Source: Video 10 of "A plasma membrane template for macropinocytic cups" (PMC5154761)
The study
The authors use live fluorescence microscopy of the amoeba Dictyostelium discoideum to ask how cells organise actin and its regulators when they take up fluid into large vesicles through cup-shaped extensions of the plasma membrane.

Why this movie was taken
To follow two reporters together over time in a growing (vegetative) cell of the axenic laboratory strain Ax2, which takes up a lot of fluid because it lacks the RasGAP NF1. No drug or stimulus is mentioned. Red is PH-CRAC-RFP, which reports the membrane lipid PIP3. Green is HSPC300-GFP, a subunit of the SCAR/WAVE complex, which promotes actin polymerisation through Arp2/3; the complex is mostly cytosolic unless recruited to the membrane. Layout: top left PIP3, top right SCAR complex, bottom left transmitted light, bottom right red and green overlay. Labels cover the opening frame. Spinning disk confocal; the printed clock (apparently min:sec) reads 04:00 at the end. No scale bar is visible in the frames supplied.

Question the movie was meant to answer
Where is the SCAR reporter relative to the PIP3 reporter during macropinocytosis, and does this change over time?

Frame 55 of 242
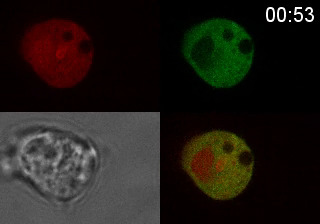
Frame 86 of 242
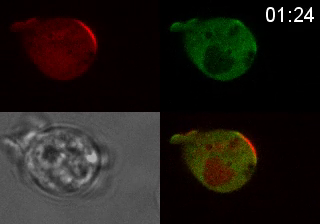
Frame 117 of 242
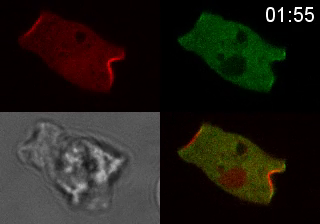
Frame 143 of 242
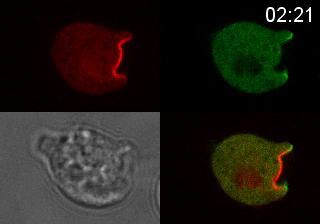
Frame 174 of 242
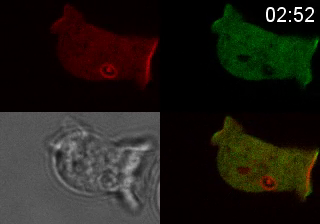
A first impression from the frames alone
SCAR collapses inward over a dying PIP3 patch and outlasts it. Seen: PIP3 shrinks from about 1:30 and reaches cytosolic level by 1:41, while HSPC300, earlier at the two ends, spreads across the former patch and fades only by about 1:48. The opposite cup repeats this weakly at 2:05-2:09. If SCAR simply needed PIP3, it should fade with it or sooner. Inference: the PIP3 centre may exclude SCAR, so losing the lipid lets SCAR re-enter, or the border ring may shrink to a disc before it disassembles. Either would make patch failure a distinct SCAR programme. PH-CRAC could instead be less sensitive than HSPC300, or the section could cut the patch rim as the cell shifts.

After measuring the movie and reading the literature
SCAR closes in as a failing patch dies
In one feeding amoeba, as one lipid-signal patch faded without forming a cup, the actin-promoting SCAR protein at one end moved inward with the shrinking patch and a weak SCAR signal stayed for about three to four seconds after the lipid signal had gone.

A Dictyostelium cell drinks by marking a patch of membrane with PIP3 and active Ras and building actin around it; SCAR, which promotes that actin, sits on the border. What does SCAR do when a patch dies without becoming a cup?

The tests that would settle cause (volumes, swapped colours, a Ras reporter, sudden PI3-kinase block) are not available, so only the sequence can be judged, on three fading patches in two cells.

In one of the three, the right-hand patch, the sequence is partly as described. PIP3 falls to background by 1:40-1:42. As it narrows, one SCAR end moves inward, from about 0 to -32 degrees round the cell, while the other hardly moves and stays at 1.2-1.4 times cytosol for 3-4 s after PIP3 has gone. Between the ends SCAR is only 1.20 and then 1.11, from 1.07, back to 1.02 from 1:44, not 1:48. Frames scatter (0.95 to 1.17), a vacuole corrupts several, and the same measure reads 1.14 at f111-117 without any PIP3 patch centred there, so the filling is not secure.

The left patch shows a clearer rise, 1.04 to 1.30, as PIP3 falls to 1.35. But PIP3 is still present, no ends converge, and the outline fails before PIP3 is lost: it supports overlap, not outlasting. In Video 11 the one usable fading patch has no SCAR once PIP3 is gone, though the signal is dim.

For the right patch the simplest account is a shrinking ring that disassembles slightly late: the same patch, narrow at birth, also has centre SCAR. A rim grazed by the single section would look alike, and fits the left patch better. The bolder idea, that losing PIP3 lets SCAR in, meets an objection in the source text: patches in cells lacking Ras-activated PI3-kinases still exclude SCAR. It needs loss of active Ras too, which was not imaged.

The source says SCAR stays only at edges; its Fig. 4B already plots SCAR lines converging as patches end. I opened Figs 4 and 5 and supplementary file 1, but not Figs 2, 3 or 6. The nearest later paper, PMC7614961, reports that failing domains lose PIP3 first and F-actin afterwards. What is left as new is a possible few-second SCAR signal in a failing patch: a centre rise in 2 of 3, persistence after PIP3 in 1 of 3, at 10-30% above cytosol. That is a SCAR version of a known order of events, not a demonstrated new programme.

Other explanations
(1) Section cuts the rim as the cell or patch moves out of plane (about 40%; overlaps with the first). For: single plane; left PIP3 looks to fade evenly while SCAR appears along it; Video 11 f69-73 shows SCAR across a whole chord at a cell end while PIP3 persists, as a grazed rim would. Against: no new PIP3 beside the left patch in plane. Cannot be tested without z.
(2) PIP3 loss lets SCAR into the former centre (about 12%). For: left patch, n = 1; a review says Leep1, a potential SCAR inhibitor, is directed to the cup interior by PIP3. Against: PI3K-null Ras patches still exclude SCAR (Fig. 6E-F, text and legend), so active Ras would also have to go; Video 11 patch shows none after PIP3 loss.
(3) PH-CRAC falls below detection before SCAR (about 20%, can coexist). For: lag is only 3-4 s. Against: PH-CRAC was the stronger signal. Needs swapped fluorophores.
(4) Noise, vacuole, cytosol gradient or outline error (about 30% for the right-patch centre, 15% for the left, under 5% for the moving right flank). For: broad null, 1.14 at f111-117, two measures corrupted by the vacuole. Against: visible line at f127-131.
Probabilities overlap.

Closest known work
Nearest: PMC7614961 (light-sheet study; opened by keyword). Cups can fail: 'Most commonly, the PIP3 domain simply fades away, followed by its associated F-actin'; SCAR rings (tagged NAP) persist through cup lifetime. Same: PIP3 goes first, the actin machinery after. Differs: F-actin rather than SCAR; the passages found do not describe SCAR in the former domain. Left as new: only the possible few-second SCAR signal within or across a failing patch.
PMC5154761 (source, opened by keyword): same reporters; Fig. 4B plots converging SCAR, no failing-patch measurement.
PMC7616836 (review; opened by keyword): during lip closure the boundary moves in with SCAR at the lip; closure, not failure.
PMC2851664 and PMC3199247: search results only, not opened. The primary Leep1 paper was not found.

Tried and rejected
A check: summed-channel contour pushed the edge outside the cell and failed to detect the visible PIP3 patch; rejected. Checks: edge search captured by the vacuole at f98-102; rejected for those frames. A check global cytosol reference made infill look larger and longer (1.36 at f103 to 1.12 at f110, which would match the first reader's 1:48); replaced by a local reference because the cytosol is brighter on that side. A check failed with an error. Left-patch values after f132 discarded (rounded tip). My first draft called the converging ring 70% likely and the left patch clear support for outlasting-type infill; both were narrowed after counting patches.

